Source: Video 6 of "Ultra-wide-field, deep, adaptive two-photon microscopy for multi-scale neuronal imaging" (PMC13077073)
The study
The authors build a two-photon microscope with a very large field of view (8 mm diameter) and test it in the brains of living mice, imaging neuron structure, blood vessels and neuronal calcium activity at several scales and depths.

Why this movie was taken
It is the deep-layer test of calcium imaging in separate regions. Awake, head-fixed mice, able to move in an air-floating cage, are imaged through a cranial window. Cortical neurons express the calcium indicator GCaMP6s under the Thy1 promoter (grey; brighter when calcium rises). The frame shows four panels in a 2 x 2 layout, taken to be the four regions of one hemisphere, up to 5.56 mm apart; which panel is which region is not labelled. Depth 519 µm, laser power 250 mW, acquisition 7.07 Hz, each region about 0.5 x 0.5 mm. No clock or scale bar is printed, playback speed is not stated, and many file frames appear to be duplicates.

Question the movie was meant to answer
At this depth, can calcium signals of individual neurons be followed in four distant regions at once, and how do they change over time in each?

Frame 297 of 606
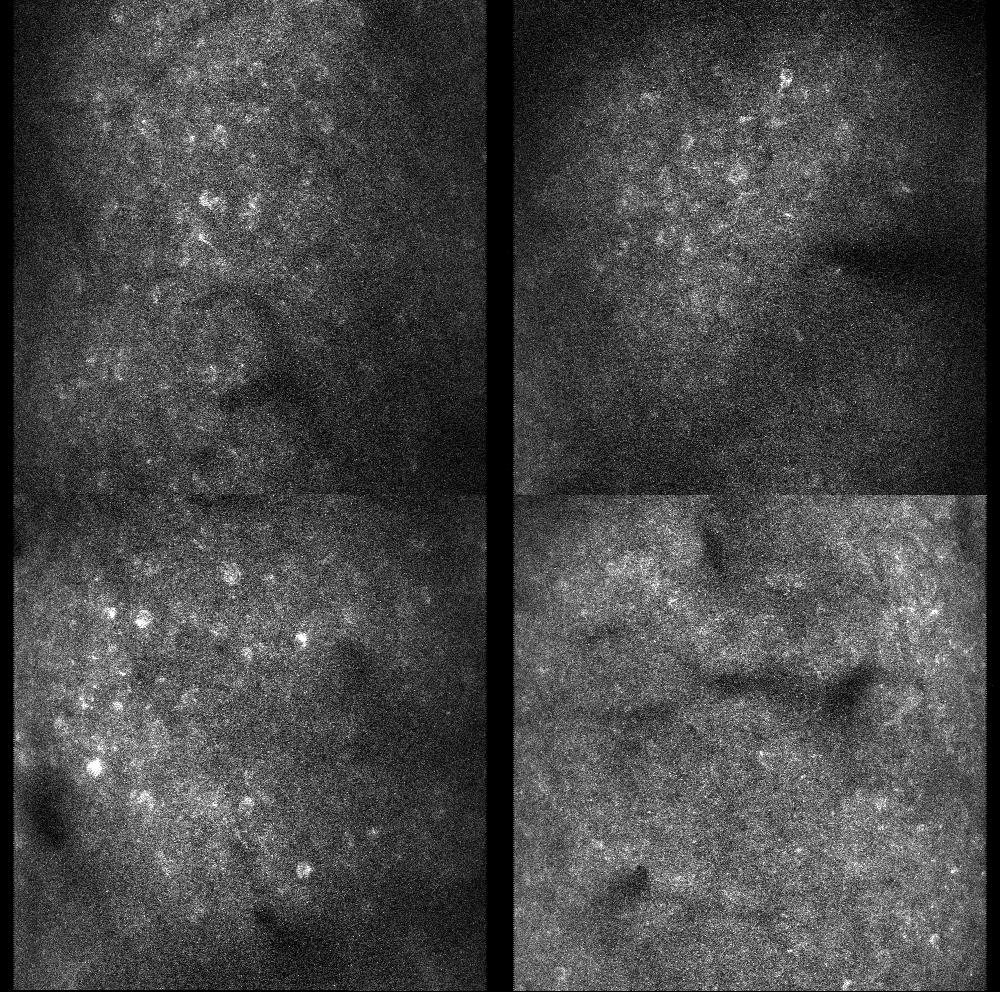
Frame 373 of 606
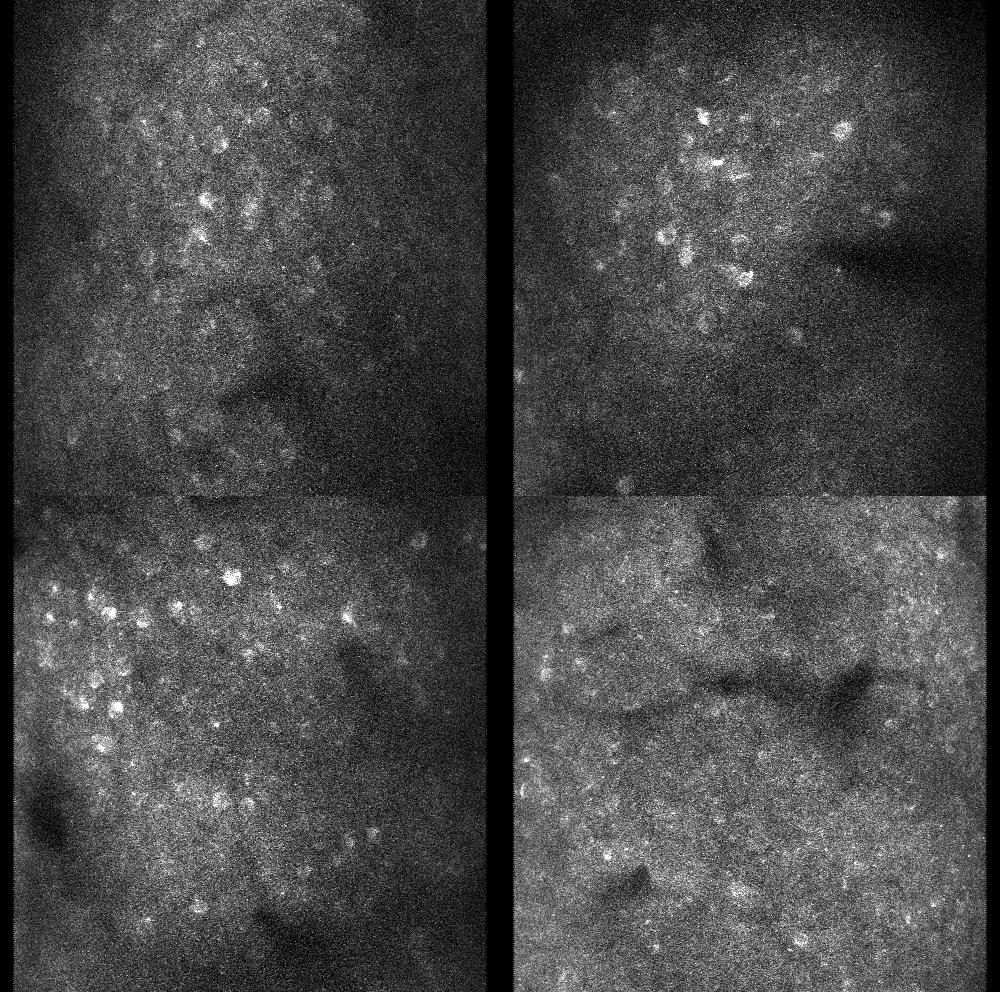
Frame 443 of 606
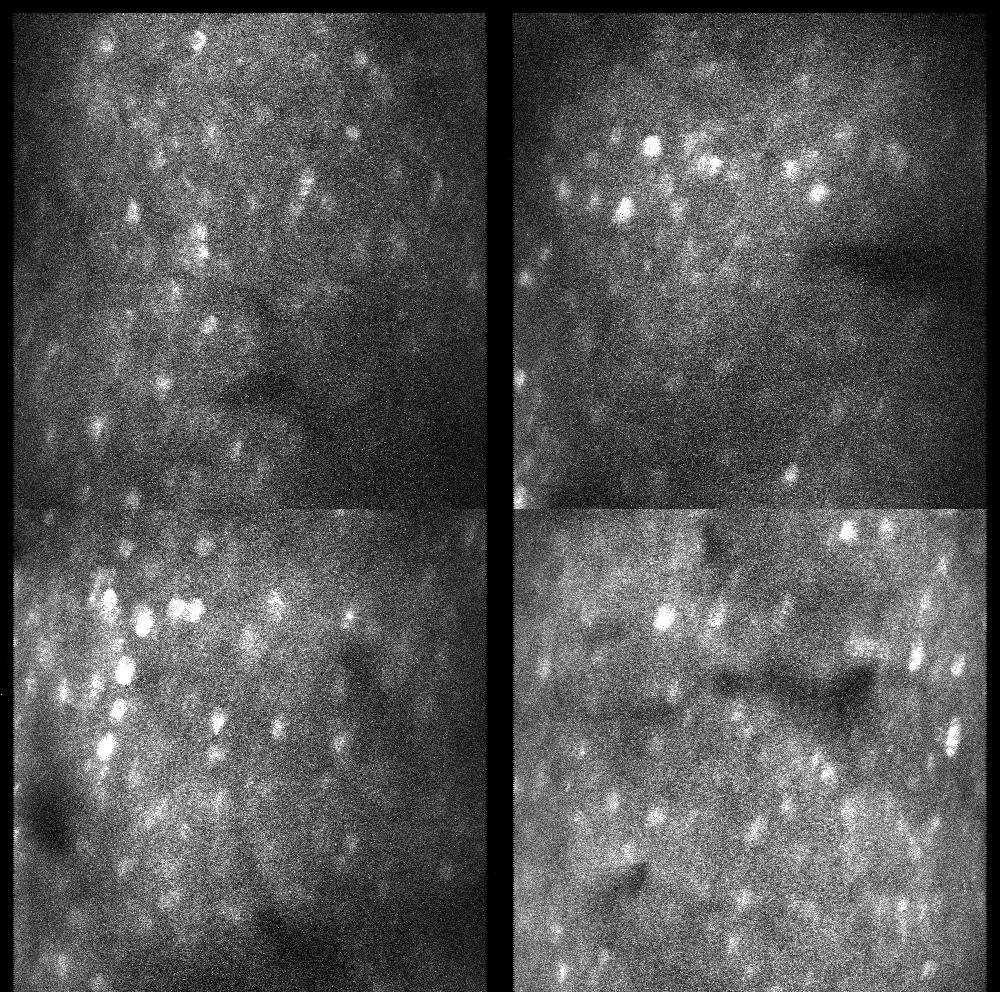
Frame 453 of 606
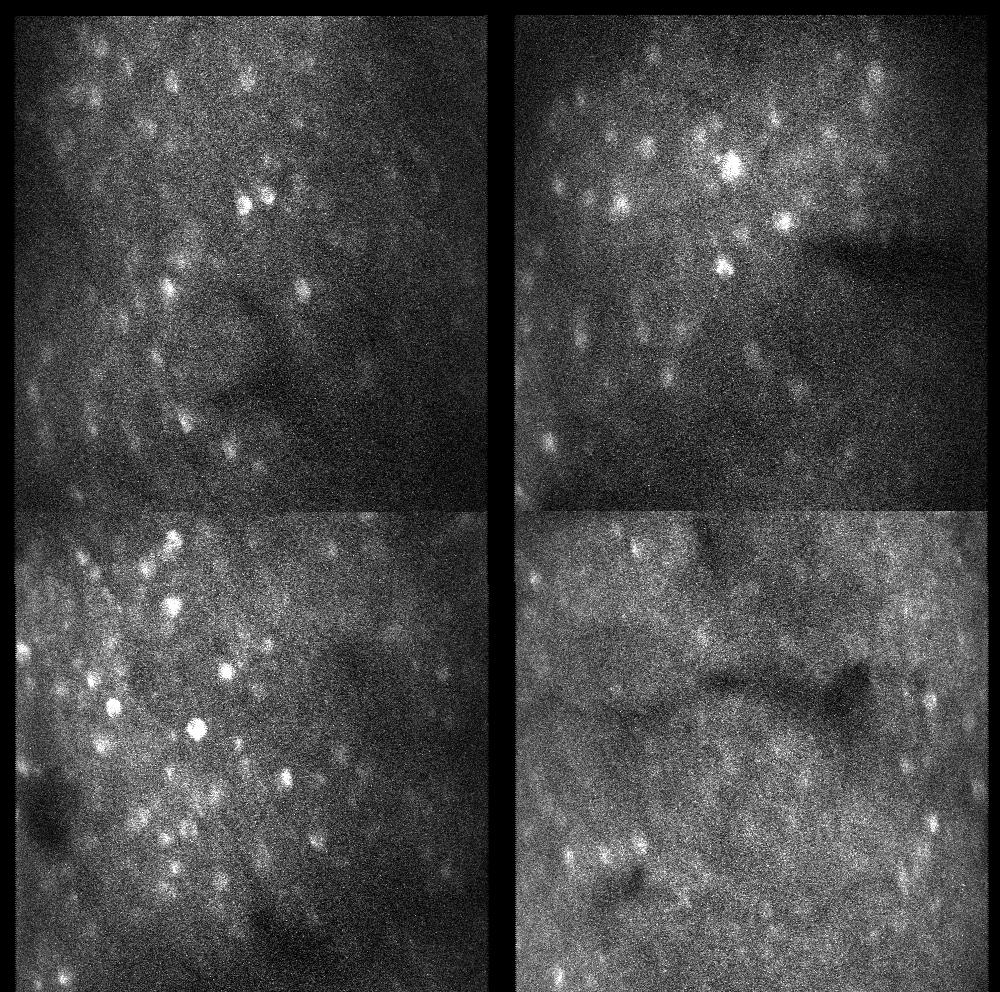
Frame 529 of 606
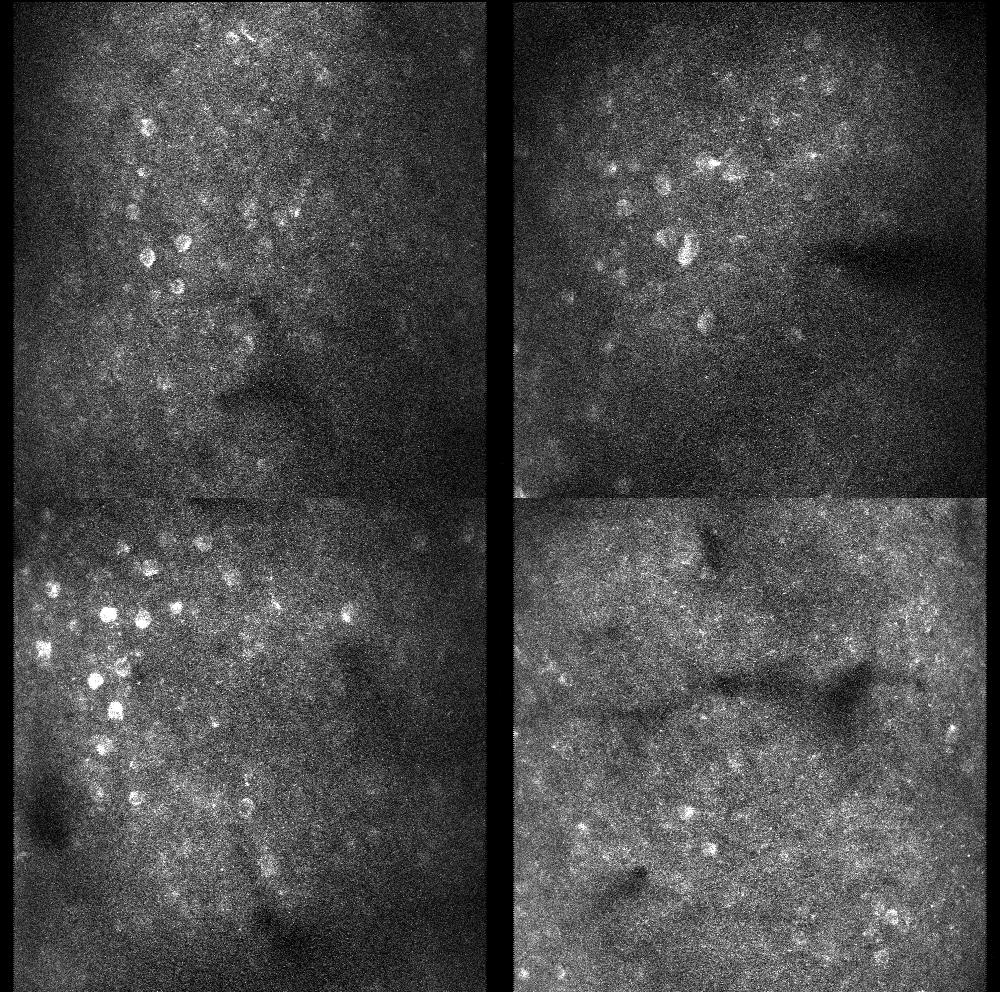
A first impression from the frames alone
Vessel outlines change before the panel edges jump, so depth may drift ahead of the obvious movement. Seen: the vessel's horizontal arm is a nearly continuous dark band at 380 and 397 but is interrupted at 415 and 432. The small vessel also looks shorter. The panel edges are still near their usual place, and the jump comes only near 441. A similar interruption is visible at 559 and 587. Inference: a slow axial shift may begin while sideways position is steady, so the broad soma event at 409 to 417 may be partly a depth change. Alternatively, neurons over the vessel brightened and filled the gap. Fine vessel outlines could serve as an internal depth gauge where edges fail.

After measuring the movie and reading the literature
Imaged plane probably shifted before obvious movement
The dark vessel itself did not change; four small bright spots on or beside it filled its gaps, but the fine background of all four brain regions in this one movie changed at about the same time and stayed changed, which suggests, without proving it, that the brain shifted slightly under the microscope before the obvious jump.

No depth stack, red vessel channel or locomotion trace exists for this movie, so the direction and cause of any movement remain untested. The question was whether a dark vessel in the lower-right region changes outline before the obvious jump at frame 441.

The gap is real at both places measured, but it does not come from the lumen, whose brightness stays at baseline. Four compact bright blobs on or beside the arm fill it. Two of the four had been bright once before, two had not, and one fades soon after the event. So activity explains part of the gap. A pale waist was there earlier, and the small vessel does not shorten before the jump. In a one-colour recording such outlines are a poor depth gauge.

A plane shift nevertheless has support from the rest of the image. In 4 of 4 panels the picture steps sideways by about half a pixel to two pixels and loses similarity to the reference. In 4 of 4 panels, pixels below the activity threshold take on a new pattern at about 411 that holds to about 441. Among 27 baseline windows in each panel none is as consistent, and the frames just before the defining window carry the pattern too. Local re-registration leaves it unchanged, and test shifts do not produce it. Of 73 bright blobs at 409-419, 51 had not been seen at that threshold before, against 9 of 24 in baseline events. Single calcium transients fade much faster than this plateau.

Several results count against a simple drift. The new state hardly resembles the jump state, and a weaker version at 233-245 has no jump after it. The raw pattern followed image brightness before correction, and event pixels share later bumps. I could not show that the shift precedes the neurons. Sustained arousal or running with weak neuropil activity remains the main rival, at about 0.18; a plane shift with an axial part is about 0.65.

Video 4 shows shared movement and a lasting offset, so movement is not unique to this file; the step itself was not tested there. Fig. 4e, g and h give sites, images and traces, with no motion measure. The nearest opened paper, PMC7318612, already describes axial motion that mimics activity and the use of vessels to measure it. What remains is a caution about this recording: some neurons that seem recruited at 409-417 may be newly imaged. A calibrated depth stack with red-labelled vessels would decide it.

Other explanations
1. Calcium and neuropil only, tissue still (for example a sustained aroused or running state). For: a broad soma event peaks at 411-417; 2 of 4 vessel blobs were bright before; raw pattern tied to brightness. Against: x-step in 4 of 4 panels; cleaned pattern absent from 0 of 27 baseline windows per panel, that is, none reached its strength. About 0.18. It cannot be excluded without a red channel.

2. Lateral movement or image warping only. For: real x-steps and an edge excursion. Against: unchanged after local re-registration and not produced by test shifts. About 0.08. Warps finer than the 75-px blocks and shifts within a frame were not tested.

3. Vessel dilation, constriction or occlusion. For: small fall in dark area. Against: lumen ROIs unchanged and compact positive blobs. About 0.04.

4. Gradual axial drift leading into the 441 jump, as first proposed. Against: abrupt onset, plateau, and a state unlike the jump. About 0.05. A depth series that loses similarity over a few micrometres could hide a ramp.

Duplicates, noise and brightness scaling: no duplicated kept frames; fine-scale noise similar, 0.209 to 0.218; ROIs divided by local background.

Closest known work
PMC7318612 (opened; Ryan et al. 2020) is nearest. Same: focal plane moves in behaving mice and mimics activity; vessels serve as an internal depth gauge. Differs: synapses in V1, red dye in vessels, reference volume and measured z. What is left as new is only a particular case: one one-colour deep recording with a shared step in four distant regions, uncalibrated. The principle is known.

PMC12119086 (opened by keyword): body movement moves the brain, recordings with visible z-motion are excluded, and blood-vessel changes alter apparent fluorescence. Same: brightness change that is not calcium. Differs: GFP controls; here lumen ROIs did not change.

PMC5559509 (search result only; not opened): 2D/3D motion correction for two-photon imaging.

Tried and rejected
First registration failed on a library argument, replaced in a check. The first lateral-shift simulation lacked an unshifted control; repeated with one in a check. The raw quiet-pixel pattern followed brightness (LL SD 0.137; r -0.39 to -0.50), so it was redone with baseline components removed. A ramp towards 441 was tested and not supported. Small-vessel shortening before 441 was tested and not found; the same measure finds the shrinkage at 445-453. Whether structure leads soma activity is unresolved: weak hints at 407-409 (z 0.6-2.4), but event pixels also rise at 407. Frame duration is not known; transient decay was the only guide. Video 5 was opened but not analysed.

